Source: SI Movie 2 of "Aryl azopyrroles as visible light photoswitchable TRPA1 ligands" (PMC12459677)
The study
The authors make light-switchable small molecules (aryl azopyrroles, whose shape changes on illumination) and test them in living zebrafish larvae with a motion assay: larvae sit in a 96-well plate, are given a compound, and are filmed before, during and after brief light pulses.

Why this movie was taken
It is part of the search for the target of one compound, TRPswitch-C. Four wells are shown. Top row: wild type (WT); bottom row: trpa1b-/- mutants, which lack the ion channel Trpa1b. Left column: 1% DMSO (negative control); right column: 20 µM TRPswitch-C. Larvae are 3 days post fertilization, three placed per well, and were kept with DMSO or compound for 1 h in the dark at 28 °C. The images are greyscale, with no fluorescent marker. Stimulation is 390 nm light in 1 s pulses (three in the standard assay); a purple box in the corner of each well marks when it is on. The printed clock runs from 0 to about 42.9 s, roughly 0.11 s per distinct frame (estimated from the frame count). Scale bars 1000 µm.

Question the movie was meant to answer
Do the larvae move in relation to the light pulses, and does this depend on compound and genotype?

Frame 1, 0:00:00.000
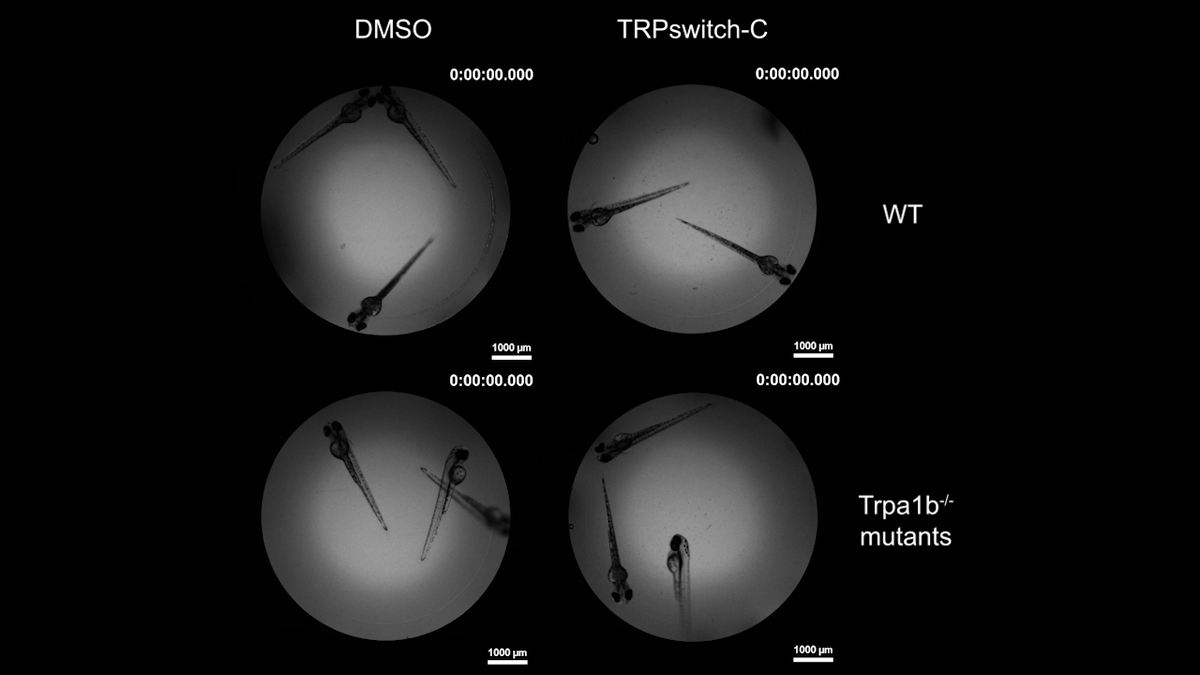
Each well holds 3-day-old zebrafish larvae whose touch and irritant circuit is already working. From other work, Trpa1b is a cation channel in trigeminal, vagal and Rohon-Beard sensory neurons. When it opens, cations enter and the neuron fires, exciting hindbrain and spinal circuits that drive motor neurons and make the trunk muscle contract alternately on the left and right. Movement is therefore an indirect readout of channel opening.

The experiment asks whether 390 nm light, by changing the shape of TRPswitch-C, can trigger that chain. The DMSO wells control for responses to light itself, through the eyes, deep-brain opsins or photochemical irritation. The mutants test whether any drug-dependent response needs Trpa1b.

No stimulus box is lit, so this is the baseline state. The larvae hold their trunks nearly straight, without the C-bend of an escape, which suggests rest, although one frame cannot prove stillness. Mutants have the same dark eyes, yolk and slender tail as wild type, so loss of Trpa1b has not grossly altered the body. An hour in compound has not visibly deformed the larvae either. Only two larvae are clear in the wild-type TRPswitch-C well; a blurred shadow at its edge may be the third.

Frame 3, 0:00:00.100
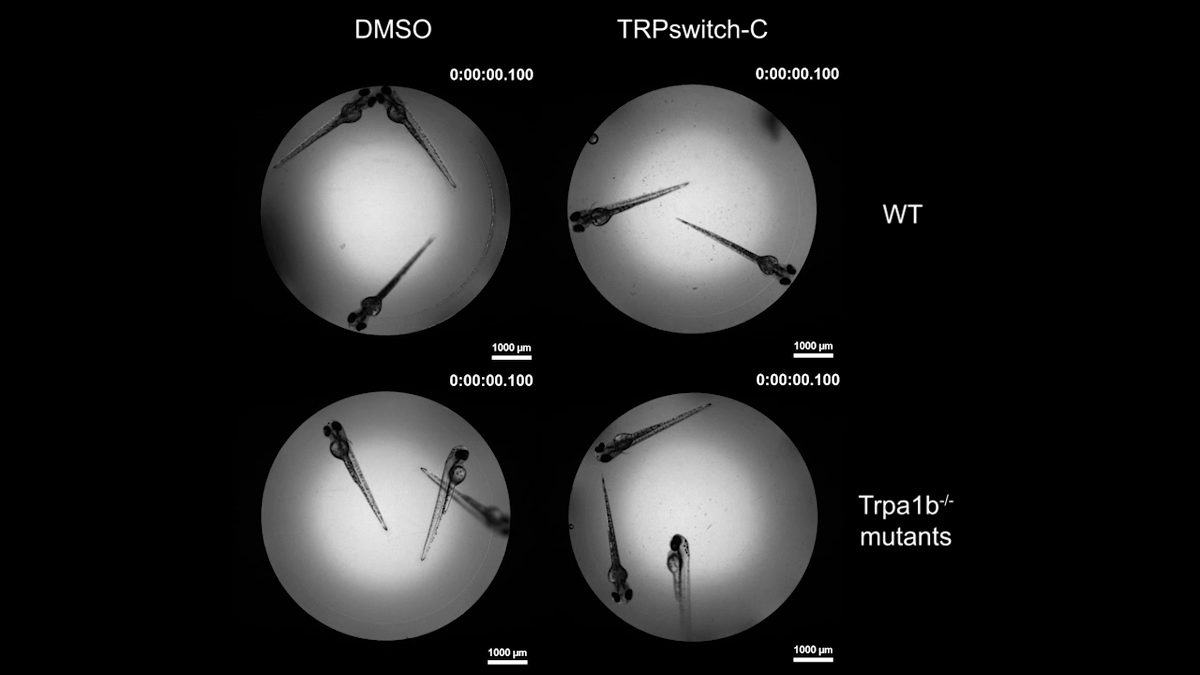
The larvae in all four wells stay at rest: every head, yolk and tail tip keeps its position and angle over this 0.1 s. From other work, a larva at this age beats its tail tens of times per second, so a swim bout under way would probably have displaced or blurred the tail. That strengthens the earlier, tentative reading of baseline quiet, and suggests that the spinal motor circuits are not driving the trunk muscle in either genotype, with or without TRPswitch-C. Silent muscle does not prove silent sensory neurons, since weak channel activity could stay below the threshold for movement.

The brightening is shared by all four wells with no stimulus box lit, so it is probably a camera or lamp settling, not the 390 nm pulse. If it is a real rise in visible light, it has not yet evoked movement, though visually driven responses can take longer than 0.1 s.

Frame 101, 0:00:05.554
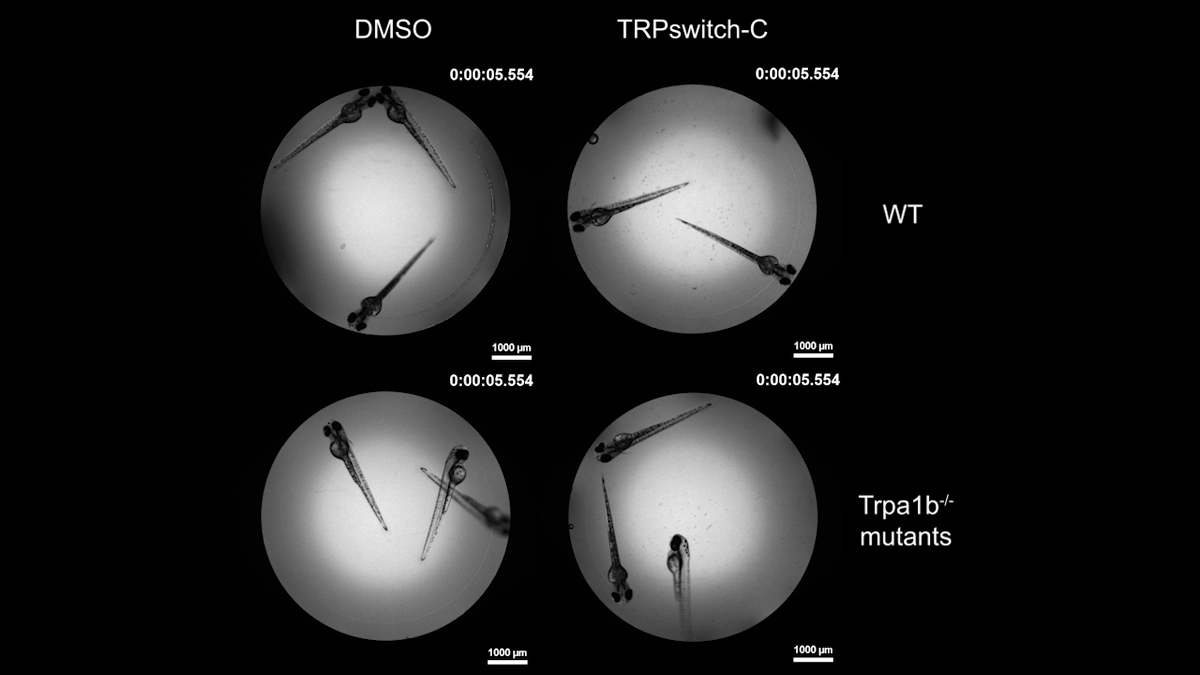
The larvae stay at rest for more than five seconds before any light pulse, in both genotypes and both treatments. Each larva keeps its place, heading and straight trunk, and no stimulus box lights. A swim bout would almost certainly have left a larva displaced or turned, though a brief twitch that returned to the same posture could be missed.

This is informative in the wild-type TRPswitch-C well, where Trpa1b is present. From other work, chemical Trpa1 agonists such as mustard oil make larvae swim vigorously. The unswitched compound is therefore probably not opening enough channels to recruit the motor circuits. The stillness does not yet separate the treatments, because 3-day-old larvae swim little spontaneously and the DMSO larvae are equally quiet. It also cannot rule out sedation or paralysis by the compound, which only a response to light could exclude.

The earlier brightening has been followed by no visible movement, which makes a delayed visual response to it unlikely.

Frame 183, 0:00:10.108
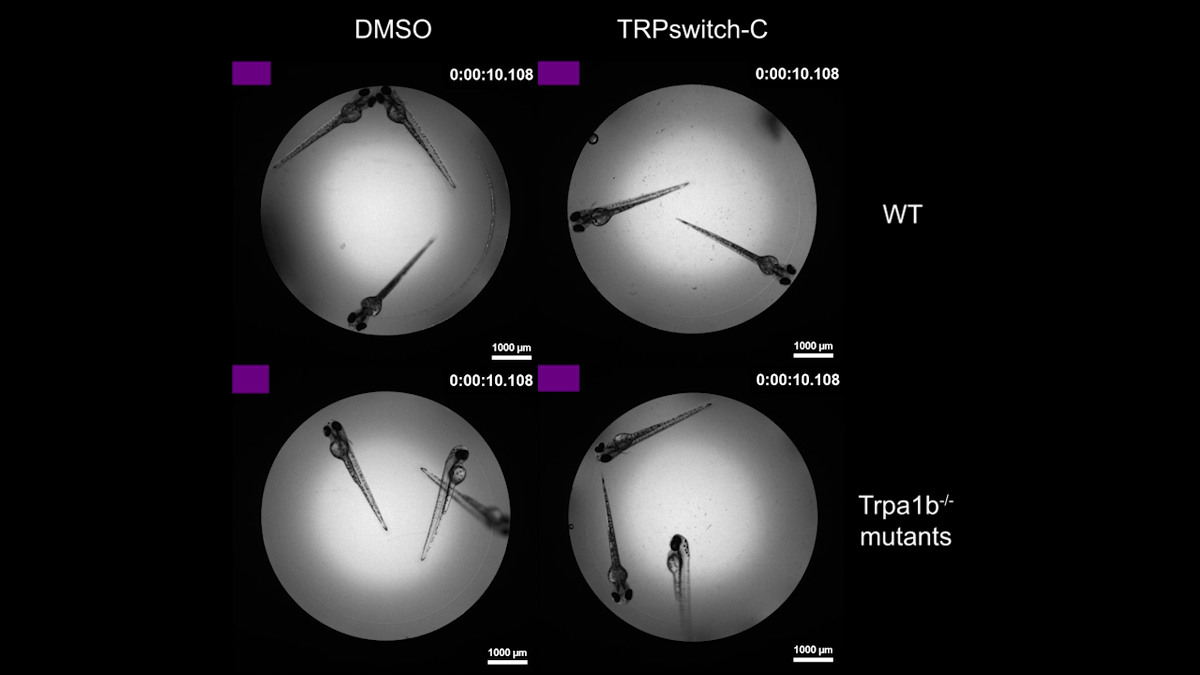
The first 390 nm pulse has now reached the larvae, but no motor response has begun in any well. Through more than four seconds without the stimulus, and into the first 0.1 s of the lit phase, every larva keeps its heading and straight trunk, so the baseline quiet extends past light onset in both genotypes and both treatments.

The light came on between 9.86 and 10.01 s, so it has acted for only 0.10–0.25 s. In azo compounds generally, each molecule changes shape within picoseconds of absorbing a photon. The slower steps are probably building up enough switched compound, opening enough channels to bring sensory neurons to threshold, and relaying their spikes to the spinal motor circuits. Stillness in the wild-type TRPswitch-C well therefore does not yet argue against Trpa1b activation; the chain may simply be incomplete. Likewise, the quiet DMSO and mutant larvae show only that the light has evoked no visible movement up to this frame.

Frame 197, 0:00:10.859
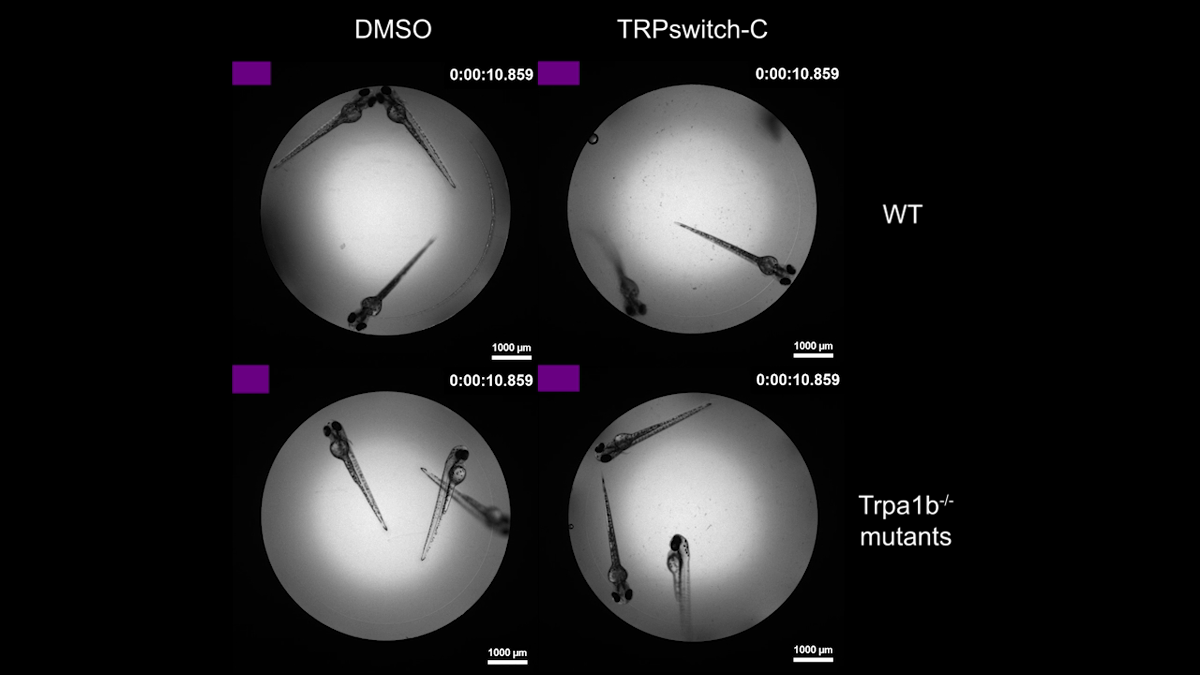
One wild-type larva in TRPswitch-C bolts while the 390 nm light is on: its motor circuits have fired, and at least this larva is not paralysed by the compound. It holds still through 10.56 s, is smeared by fast motion with its trunk curved at 10.66 s, and by 10.86 s has turned roughly 100° and moved its head about 2.5 mm along the wall.

With onset at 9.86–10.01 s, the delay is about 0.55–0.80 s. Touch escapes start within tens of milliseconds, and another light-dependent Trpa1b ligand, optovin, moves larvae of this age within milliseconds (PMC5605526). The extra delay therefore probably reflects slow build-up of switched compound until enough Trpa1b channels open, rather than slow circuits.

The wild-type DMSO well is not perfectly quiet: at 10.21 s one larva flicks its tail by about 0.1 mm and returns almost to its posture within 0.1 s. This could be a weak response to the light itself or a spontaneous twitch, but it is far briefer and smaller than the swim. Both mutant groups stay still. Only one larva has swum, so chance swimming remains possible.

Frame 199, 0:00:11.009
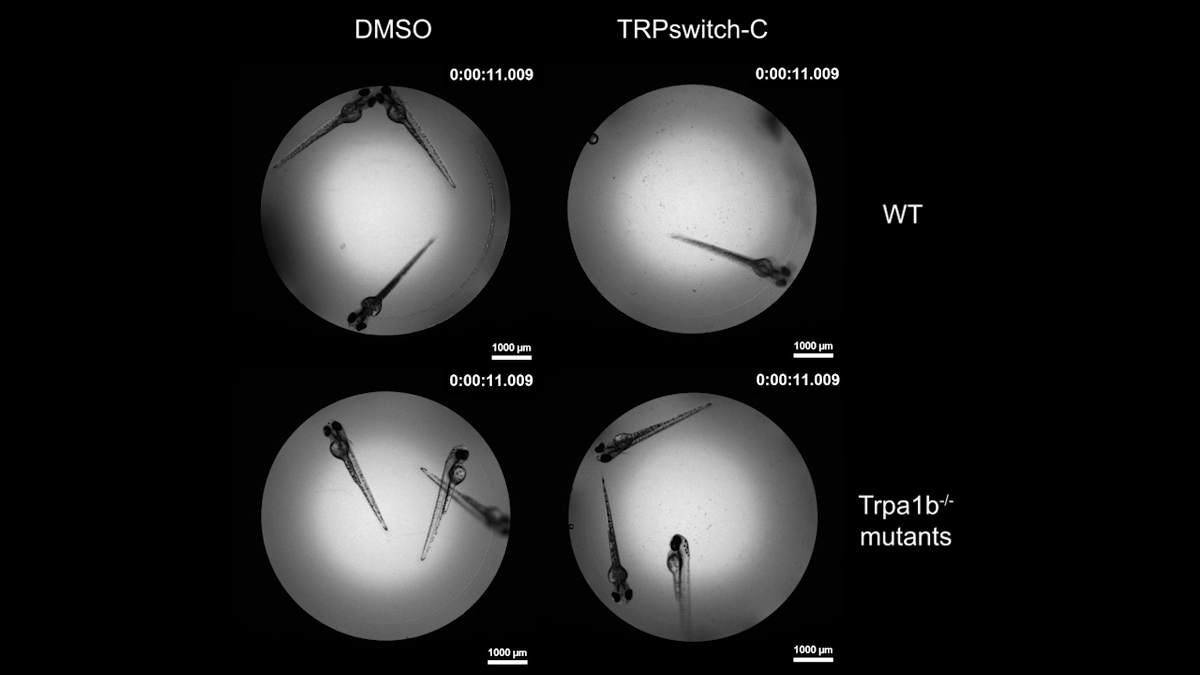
The first wild-type TRPswitch-C swimmer crosses the well just as the pulse ends, so its response has outlasted a single startle bend. Within 0.15 s it leaves the wall and becomes a long smear along the opposite rim, roughly 4–5 mm away, at about 30 mm/s. The smear is this larva, because the two others are still accounted for: one as the shadow at the rim and one as the resting neighbour.

The smear begins beside that neighbour's head, and the neighbour's eyes and trunk blur while its tail tip swings about 0.3 mm without any change of place. A knock or wake from the passing swimmer is therefore the likeliest cause, although an incipient response of its own cannot be excluded.

The swimmer started before the light went off, so light offset did not trigger it. Switched compound could keep Trpa1b open for a time in the dark, but a bout already under way needs no further channel opening. Both mutant groups remained still through the whole pulse and the wild-type DMSO group made only its brief tail flick, which strengthens the case that swimming needs drug plus channel.

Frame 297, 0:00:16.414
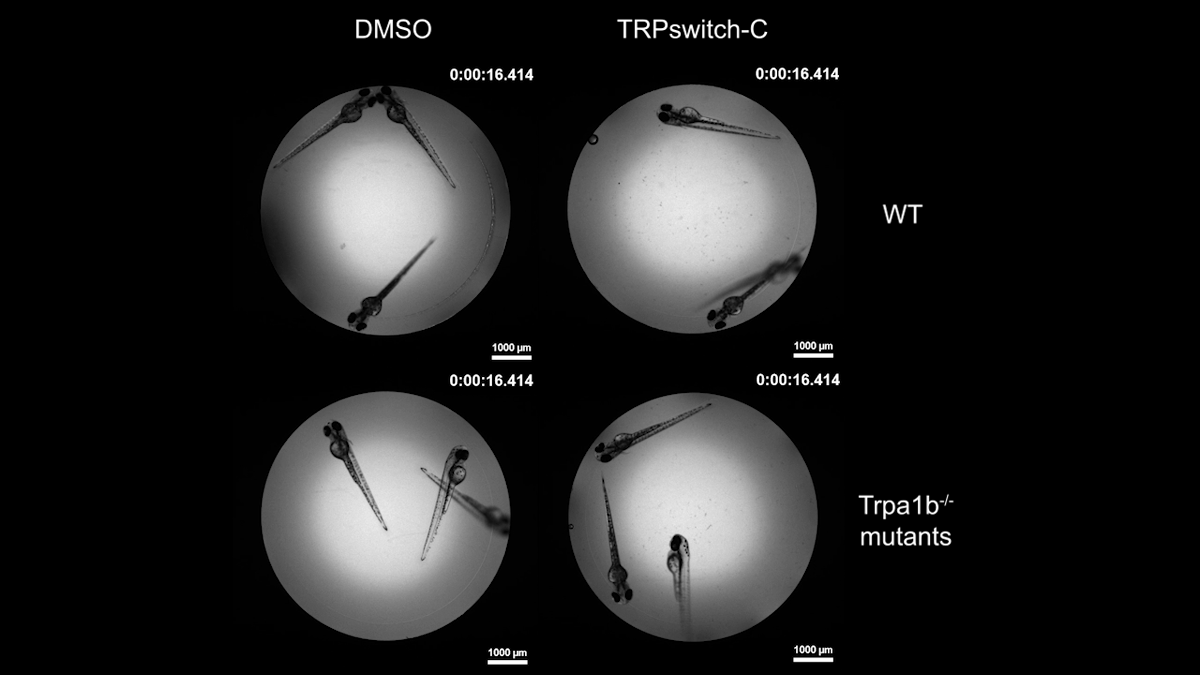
After the light goes off, the other two wild-type TRPswitch-C larvae join the first, and all three swim before settling. The neighbour rests, straight and sharp, through 11.31 s while the first swimmer laps the well past it, then swims by 11.41 s. The shadow at the rim resolves into the third larva, which moves into view by about 11.7 s and has left by 12.01 s. These late starts, about 0.4 and 0.9–1.0 s after the light, could come from lingering Trpa1b drive or from touch and wake as the first swimmer passes.

Vigorous swimming lasts until about 15.4 s, some 4.4 s after the pulse. Switched compound keeping Trpa1b open is a probable source, though a self-sustaining motor state could contribute: from other work, larvae of this age naturally swim in bouts of a few seconds (PMC7029186). By 15.56 s two larvae have stopped and they hold their positions at 16.41 s. The third stays blurred against the rim without travelling, so its blur is probably depth. Settling could reflect compound relaxation, channel desensitisation or circuit fatigue.

The DMSO groups and treated mutants keep their positions throughout, strongly supporting a response that needs both compound and Trpa1b.

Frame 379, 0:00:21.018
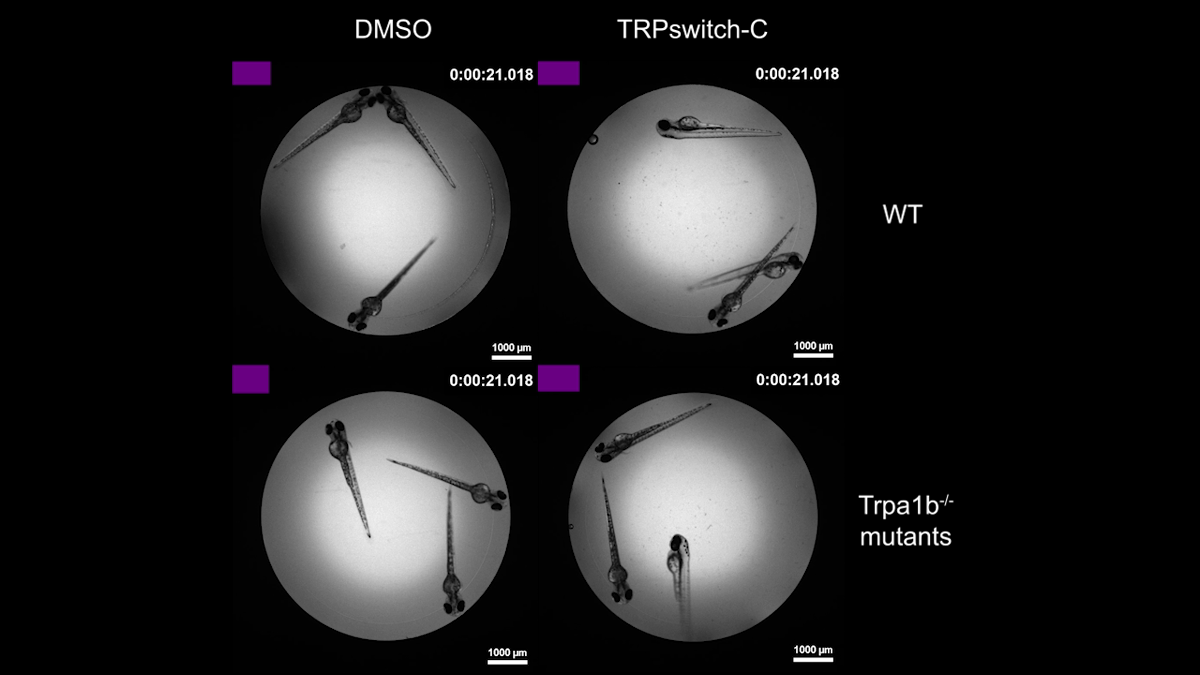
The wild-type TRPswitch-C larvae have come to rest, and the second 390 nm pulse finds them still, with no response yet. The third larva comes into focus by 17.21 s with its head in nearly the same place, so its earlier blur was probably depth as it sank or tilted. Another rolls from belly-down onto its side without travelling, a posture common before the swim bladder inflates. The drive to swim has therefore faded in the dark; renewed swimming would argue against lasting desensitisation or exhaustion.

The DMSO mutants supply a useful control: between 17.21 and 17.41 s the larva at the rim swims more than 2 mm along the wall and turns, while the larva whose body it crossed pivots in place, beating its tail until about 18.2 s. Both have essentially stopped by 18.7 s. Locomotor circuits thus work without Trpa1b. Six seconds after the light, this brief bout is probably spontaneous, and their near-simultaneous start suggests that one set off the other by touch. Treated mutants and wild-type DMSO larvae stay still.

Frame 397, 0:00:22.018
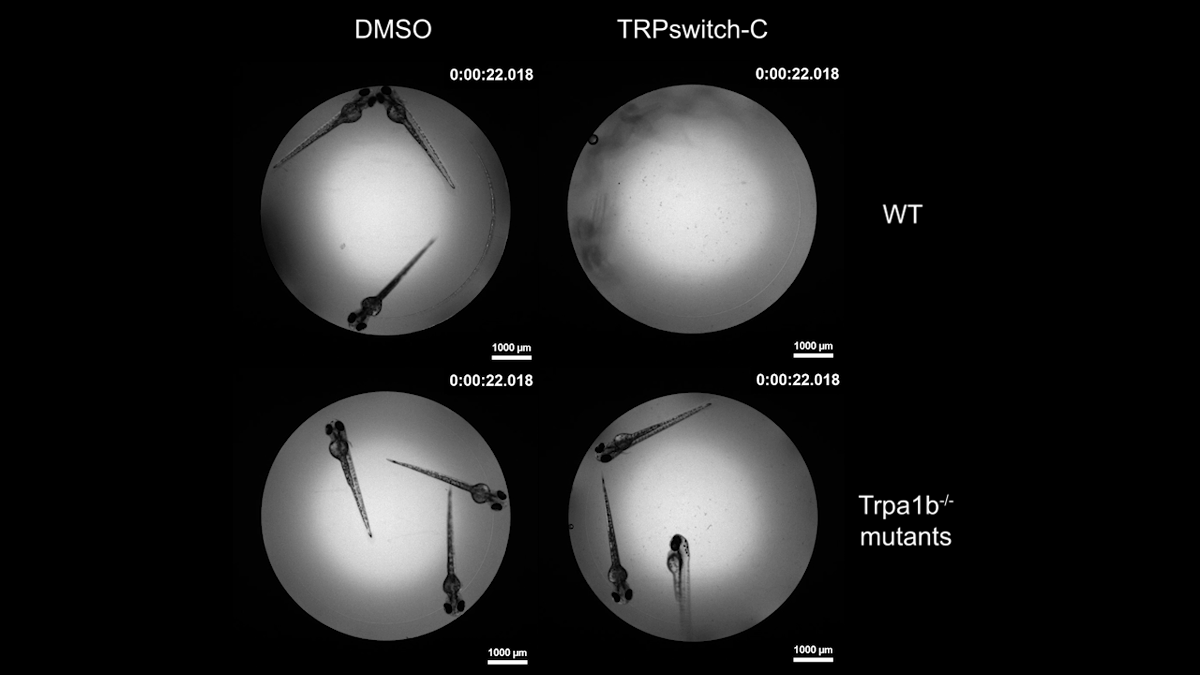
The second pulse sends all three wild-type TRPswitch-C larvae swimming again, so their light-evoked response is repeatable and chance is now an unlikely explanation. All three hold their postures through 21.77 s. At 21.87 s, with the light still on, all three resting bodies have faded together as they leave within one exposure, and by 22.02 s only fast-motion smears remain along the opposite side and upper rim. The start thus comes about 0.75–1.0 s into the light and before its end, so light offset is not the trigger. Long stillness followed by such synchrony suggests that switched compound accumulates until enough Trpa1b channels open to bring sensory neurons to threshold. Contact could have linked the crossed pair, but not easily the larva lying well apart.

This renewed response argues against lasting channel desensitisation or circuit exhaustion after the first pulse, and fits switched compound having relaxed or cleared from the channel in between.

Treated and DMSO mutants stay still. In the wild-type DMSO well the other of the two upper larvae flicks its tail tip at 21.32 s and returns at once. Two such twitches, each within half a second of light onset, hint at a weak drug-independent response to the light, though chance is possible; neither becomes a swim.

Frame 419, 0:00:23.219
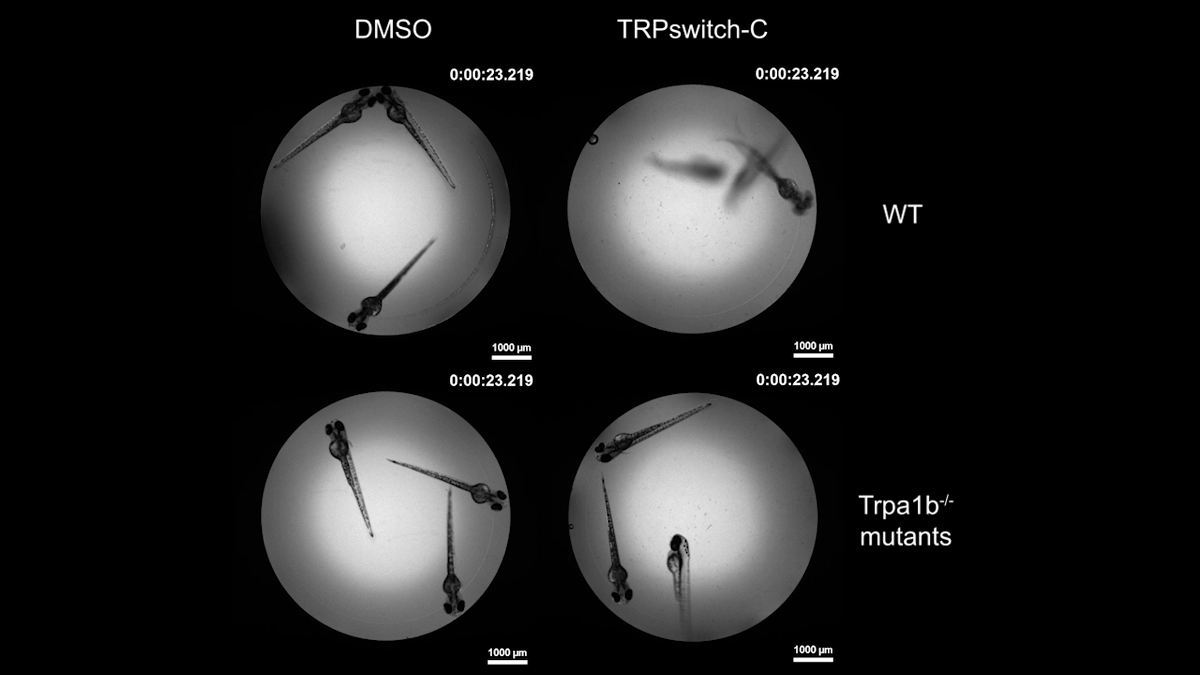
The wild-type TRPswitch-C larvae keep swimming for at least 1.2 s after the second pulse ends, so again the response outlasts the light. In the first 0.2 s of darkness they leave one side of the well and reappear as smears along the other, several millimetres in a fraction of a second. The spinal circuits are producing strong alternating contractions: at 22.67 s the tail traces a wide fan within one exposure, and at 23.02 s a trunk is tightly curled, as in an escape bend or sharp turn.

By 23.22 s one larva's yolk and trunk are sharp while its head and tail remain smeared, so it is probably nearly stationary, still beating its tail against the wall. The other two are blurred, perhaps partly by depth. Travel may be slowing, but the motor drive has not stopped. Trpa1b held open by lingering switched compound remains a likely source, although close contact could add touch input.

Treated mutants and both DMSO groups stay in place, so the dark phase also evokes no swimming without both drug and channel.

